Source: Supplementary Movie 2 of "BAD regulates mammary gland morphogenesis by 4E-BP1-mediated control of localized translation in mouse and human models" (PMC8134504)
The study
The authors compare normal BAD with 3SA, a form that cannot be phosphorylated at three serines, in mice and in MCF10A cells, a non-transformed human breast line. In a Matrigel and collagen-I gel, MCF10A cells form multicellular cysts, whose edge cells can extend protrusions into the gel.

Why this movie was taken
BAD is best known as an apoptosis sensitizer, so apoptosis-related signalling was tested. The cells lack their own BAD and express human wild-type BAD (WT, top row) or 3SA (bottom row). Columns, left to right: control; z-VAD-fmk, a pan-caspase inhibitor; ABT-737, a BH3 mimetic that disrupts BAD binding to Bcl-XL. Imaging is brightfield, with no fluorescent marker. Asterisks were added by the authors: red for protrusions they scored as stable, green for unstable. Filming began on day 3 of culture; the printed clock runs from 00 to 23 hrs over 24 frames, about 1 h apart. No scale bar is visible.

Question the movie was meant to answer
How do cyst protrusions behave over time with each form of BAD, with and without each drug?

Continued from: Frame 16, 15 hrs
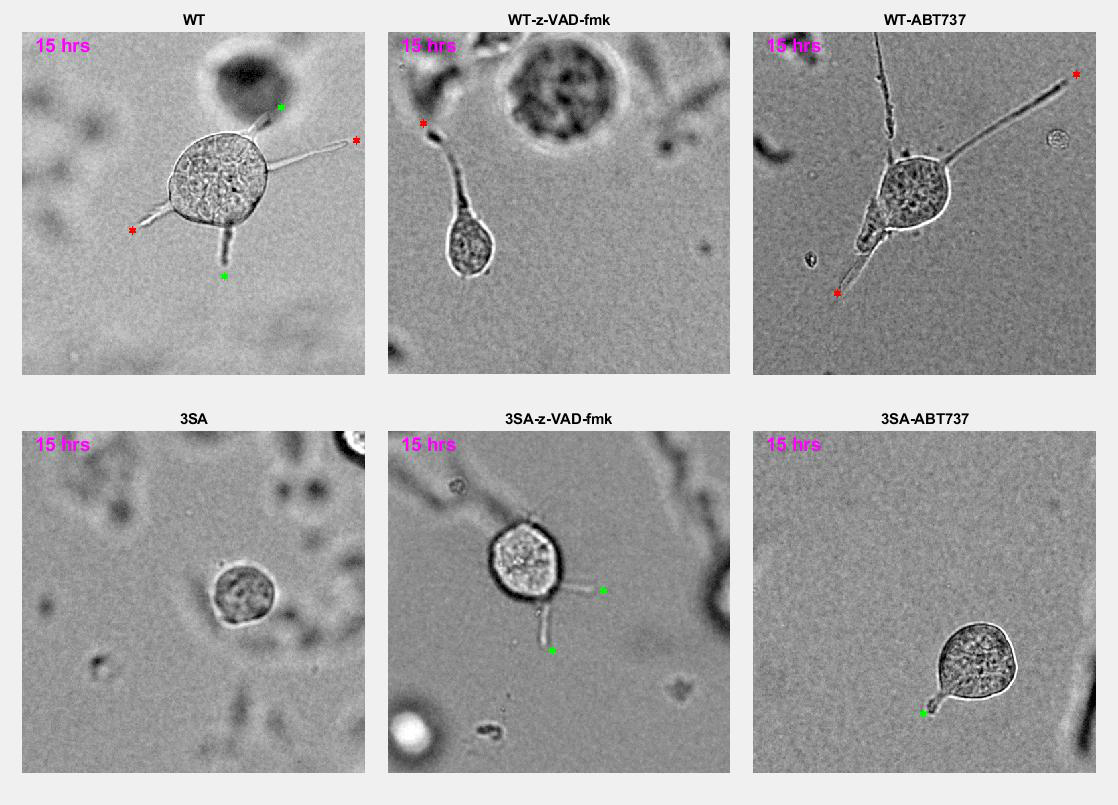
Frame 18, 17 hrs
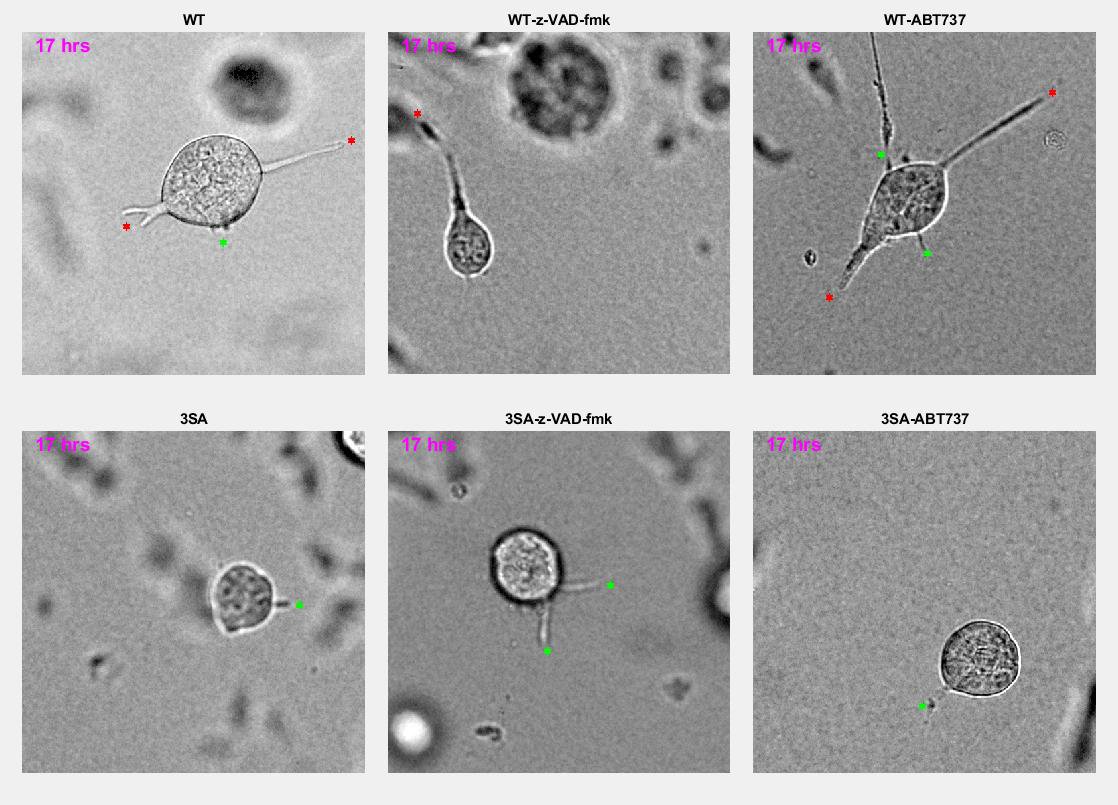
The 3SA cyst in ABT-737 has lost the process it had kept since about 11 hrs. This thinned and lengthened slightly at 16 hrs, then withdrew by 17 hrs, leaving a small speck out in the gel where its swollen end had been, probably a tip still stuck to collagen. If so, grip at the tip was not the only weak point; the shaft failed behind it. In z-VAD-fmk, the 3SA pair has lasted about three hours without net growth: one lengthened, then shortened. Untreated 3SA pushed out another short process.

WT cells also prune. The untreated cyst withdrew both unstable processes, one to a stub by 16 hrs and the other completely by 17 hrs, yet kept both stable ones, one newly forked. In ABT-737, the basal lobe smoothed into a broad cone as the body stretched, supporting outward movement of cells or material. Its longest process shortened by about a fifth. Its spike toward the neighbour vanished at 16 hrs as the neighbour's tip drew back, then re-formed at 17 hrs as that tip returned, and a second small process appeared elsewhere. In z-VAD-fmk, the WT process crept about a quarter of a cyst diameter further out, while a short tail flickered at the opposite end.

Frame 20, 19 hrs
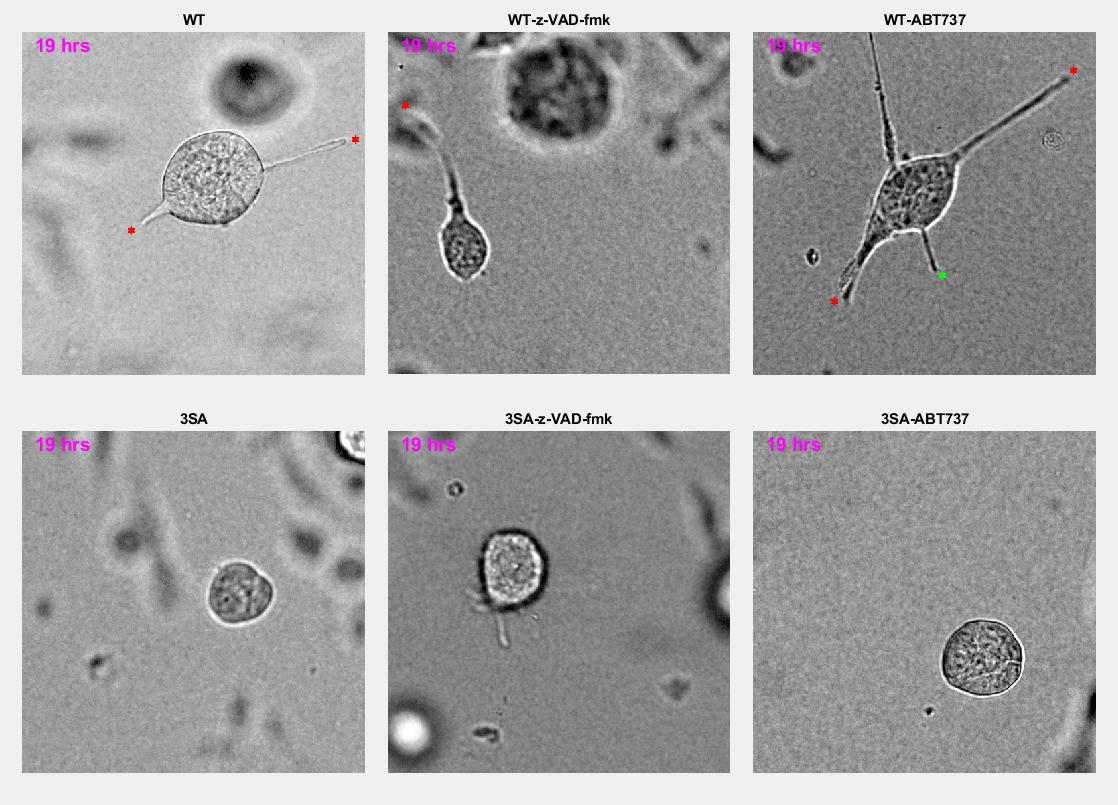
The 3SA cells end another round of outgrowth with no lasting process. The untreated cyst withdrew its short process by 18 hrs and stayed rounded and intact. In ABT-737, the remaining nub is gone by 19 hrs while the speck stays out in the gel, supporting my guess that a tip remnant was left behind. In z-VAD-fmk, both older processes are lost by 19 hrs, the lower one shortening first. A new process beside it, visible at 18 hrs, apparently lengthened to about half a diameter, with two tiny ones nearby: replacement again, despite blocked caspases.

WT cells discard side attempts but keep their main processes. In z-VAD-fmk, the tail opposite the main process shot out to more than half a cyst diameter at 18 hrs and shrank to a point by 19 hrs. The untreated cyst lost its stub and resolved its fork into one process. In ABT-737, the longest process regained about a sixth of its length, the short lower one roughly doubled, and the broad cone split at its tip, probably probing two paths. The neighbour's process now ends on this cyst at 18 and 19 hrs with no visible gap, meeting it where the spike stood; this looks like contact, though brightfield cannot exclude overlap in depth.

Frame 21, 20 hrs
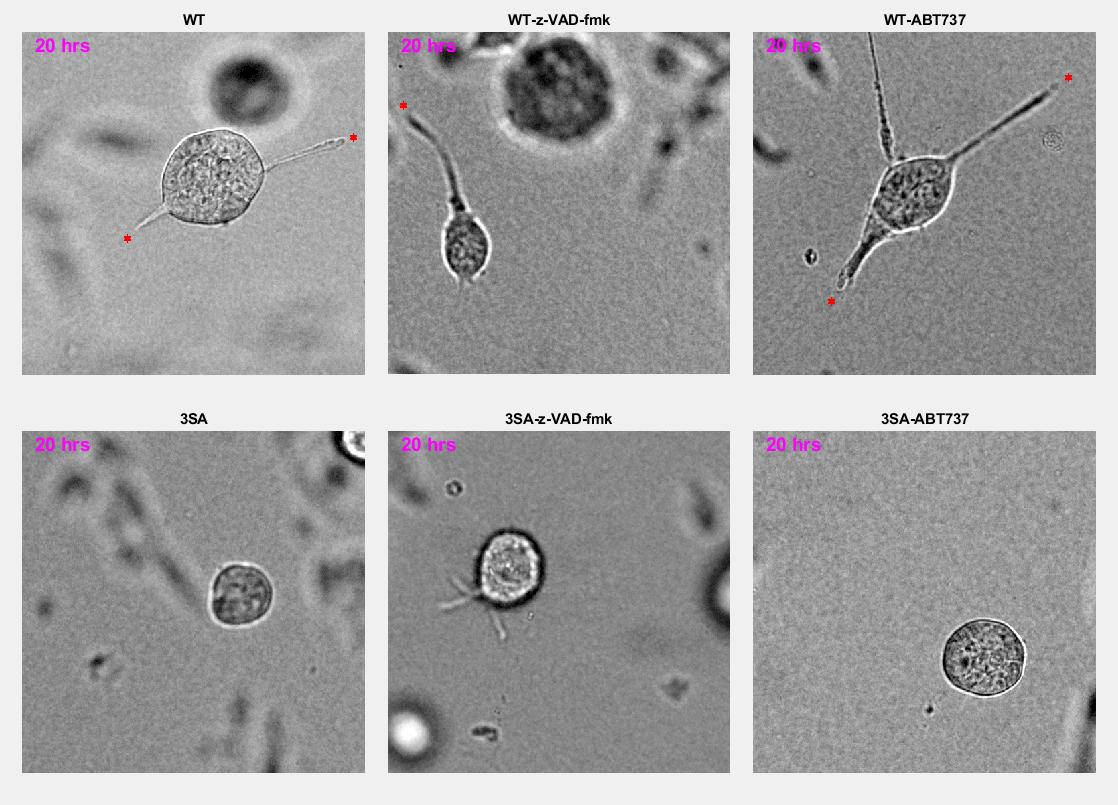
The WT cells keep pruning side attempts while holding their main processes. In ABT-737, the WT cyst has withdrawn its short lower process completely within an hour of its doubling, so recent growth does not predict survival in WT either. Its longest process shortened slightly, and the cone's split tip narrowed and drew back a little, as if the two paths were merging again. The neighbour's process still ends on this cyst, so the apparent contact has lasted about three frames. The untreated WT cyst kept both processes. In z-VAD-fmk, the main WT process held while the opposite end of the body raised two tiny points.

The 3SA cyst in z-VAD-fmk is still initiating: its two tiny projections grew to a diverging pair, the longer about half a cyst diameter, while the neighbouring process held or shortened slightly. Caspase inhibition again permits fast outgrowth, with persistence untested. The other two 3SA cysts stay rounded and intact, without protrusions. Death therefore looks unlikely, but one frame cannot tell a pause from lasting quiescence. A blurred elongated cell near untreated 3SA lies in another plane and is not its protrusion.

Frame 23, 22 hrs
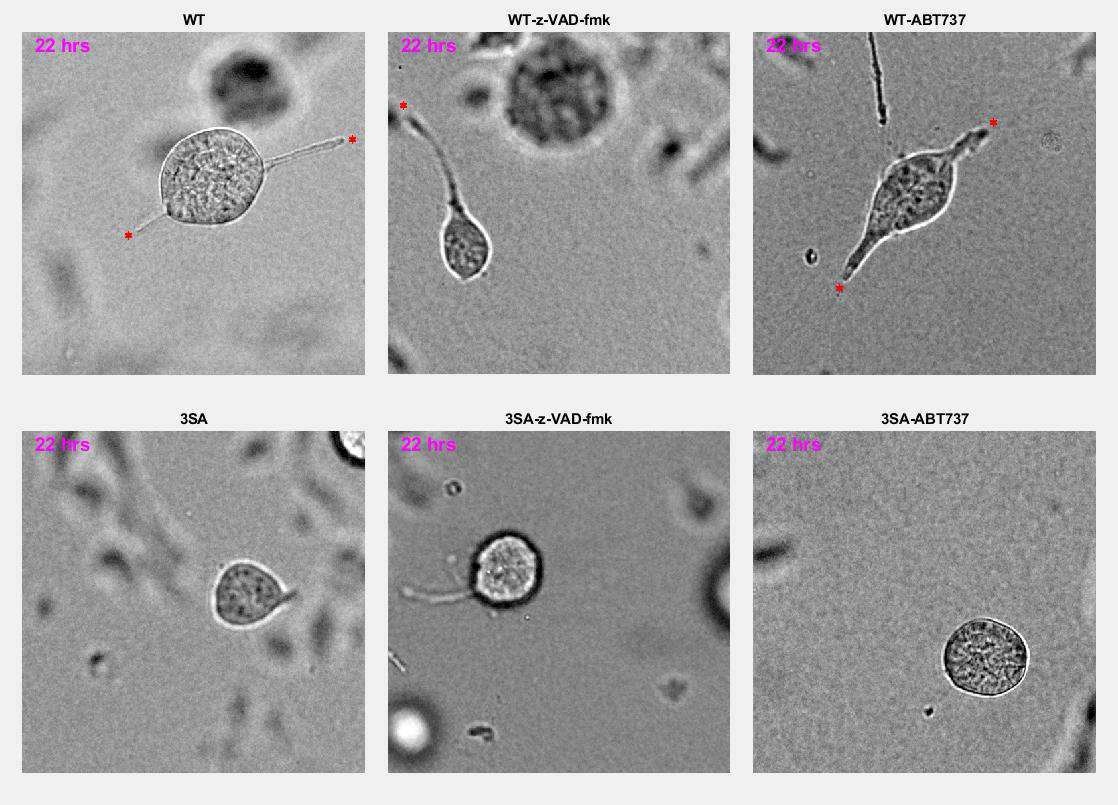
The WT cells show that a long-lived protrusion can still shrink. In ABT-737, the longest WT process lost about a fifth of its length by 21 hrs and well over half by 22 hrs, becoming shorter and thicker. Its contents probably drew back toward the body as tip grip weakened, yet it did not vanish. The opposite cone's split tip resolved into one tapered process, and the neighbour's process pulled away from this cyst by 21 hrs, so the apparent contact was not durable. Untreated WT kept both processes, and WT in z-VAD-fmk held its main one while discarding its opposite points and raising a blunt one.

Untreated 3SA was only pausing: it had short processes on opposite sides by 21 hrs, then lost one by 22 hrs. The other remains, with the body tapering into it. In z-VAD-fmk, 3SA lost the lower neighbouring process, all but a small knob, while another reached about a cyst diameter. Its side branch has thinned behind a round, swollen tip. Persistence of the long one is untested. 3SA in ABT-737 stayed rounded and intact.

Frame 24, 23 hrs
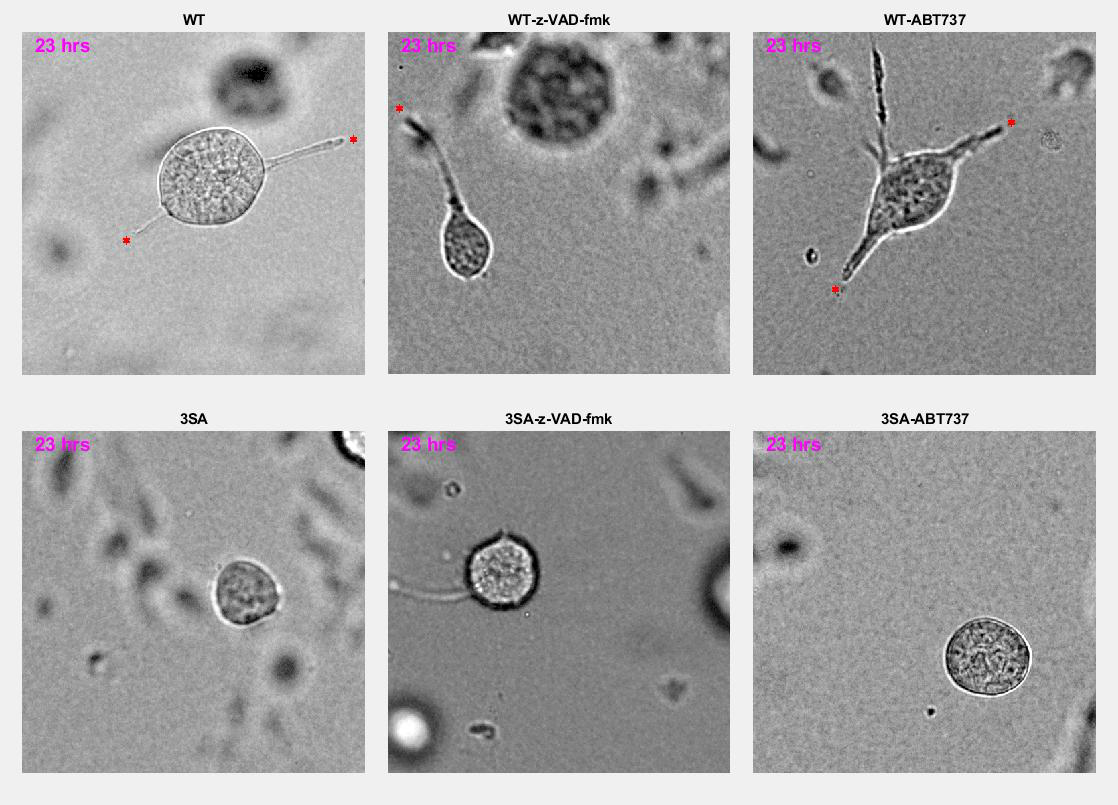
The WT cells end the day still holding protrusions, while the untreated 3SA cyst ends with none: it withdrew its last process to at most a tiny nub within the hour and rounded up, intact. In ABT-737, the WT process that shrank last hour regrew by about a third and thinned, so its partial retraction was reversible. This cyst also raised two diverging spikes near the neighbour's process, and one appears to bridge to its tip, so contact may recur from this side, though overlap in depth remains possible. Untreated WT kept both processes, and WT in z-VAD-fmk kept its main one.

The 3SA cyst in z-VAD-fmk extended its process slightly, almost to the edge of the field. The side branch disappeared but left a round speck near where its tip had been, probably a remnant stuck in the gel, and a tiny point rose elsewhere. Filming stops before persistence can be judged. 3SA in ABT-737 stays rounded.

Across these single cysts, 3SA cells initiate repeatedly but rarely hold, without visible death or clear rescue by either drug. That suggests a defect in maintaining protrusions, perhaps in adhesion, actin control or the supply of material to them. If the drugs worked, it argues against caspase activity or Bcl-XL binding as the cause.

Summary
MCF10A cysts invade the gel when edge cells extend processes, in general by assembling actin and gripping matrix. Whether a process lasts depends on balancing outgrowth and anchorage against retraction. Cells with wild-type BAD usually held their main processes. Untreated WT started one by 02 hrs and another between 05 and 07 hrs, and kept both to 23 hrs while discarding side attempts. WT in z-VAD-fmk started at 05 hrs, swapped its first shaft for a branch by 12 hrs, then kept that arm, which shortened by 13 hrs and crept out again. WT in ABT-737 held its first process throughout and added a second from 10 hrs, which shrank sharply by 22 hrs but partly regrew.

The 3SA cells kept starting over. Untreated 3SA lost a process nearly a cyst diameter long between 12 and 13 hrs and ended with none. 3SA in ABT-737 kept one from about 11 to 16 hrs, then stayed rounded. 3SA in z-VAD-fmk replaced processes repeatedly, ending with a long, young one. No followed cyst visibly fragmented. Untreated WT, untreated 3SA and 3SA in ABT-737 each widened by about 15–17% over the day, which fits living, growing cysts.

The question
Partly answered. WT processes lasted many hours with or without drug (07, 13, 19 and 23 hrs), whereas 3SA processes formed but usually disappeared within about five hours (untreated: 00–01 and 12–13 hrs; ABT-737: 07–08 and 16–17 hrs; z-VAD-fmk: 14–15 and 18–19 hrs). z-VAD-fmk did not clearly rescue 3SA. ABT-737 neither rescued 3SA nor made WT behave like it. This favours a role for BAD phosphorylation in protrusion stability, outside caspase activity and Bcl-XL binding. A companion movie points to another route: with 4E-BP1, a repressor of cap-dependent translation (PMC6682726), knocked down, a 3SA cyst held one process from 00 to 23 hrs, while its control-shRNA counterpart kept losing them.

The limits are one cyst per condition, differing starting states, one focal plane that could hide tilted processes, and no visible proof that either drug worked. WT in ABT-737 already had its first process at 00 hrs, so only its second clearly arose during filming. The last 3SA process in z-VAD-fmk (23 hrs) bears no stability mark and outlives the film.

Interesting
First, body shape seems to follow the kind of process rather than the BAD form. WT bodies drew into a teardrop or stretched where a process was thick or broad-based (z-VAD-fmk 07 hrs, ABT-737 19 hrs). Untreated WT and 3SA in z-VAD-fmk stayed nearly round beside thin ones (23 hrs). In the companion movie, a WT control cyst also stayed round beside two long processes, while 3SA with 4E-BP1 knocked down was a teardrop. Broad bases may carry more tension or moving cells. Confidence is moderate; traction microscopy and labelled nuclei would separate these.

Second, WT processes can shorten and recover (ABT-737, 21–23 hrs; untreated, 13–15 hrs), as one did in another companion movie, shrinking to a stub and regrowing. Most 3SA retractions here ran to completion. WT may have anchors along the shaft that stop collapse. Confidence is low to moderate, because a 3SA cyst in that companion movie kept a short process for hours. Imaging paxillin and F-actin every minute, with laser cutting of shafts, would test it.

Third, 3SA processes twice left a speck in the gel near where the tip had been (ABT-737, 17–23 hrs; z-VAD-fmk side branch, 23 hrs), possibly an adherent tip whose shaft failed behind it. WT can leave material too, as the beaded thread in ABT-737 shows (04 hrs), so this is not specific to 3SA. Confidence is moderate for a remnant, low for the mechanism. A membrane label with collagen reflection imaging would test it.

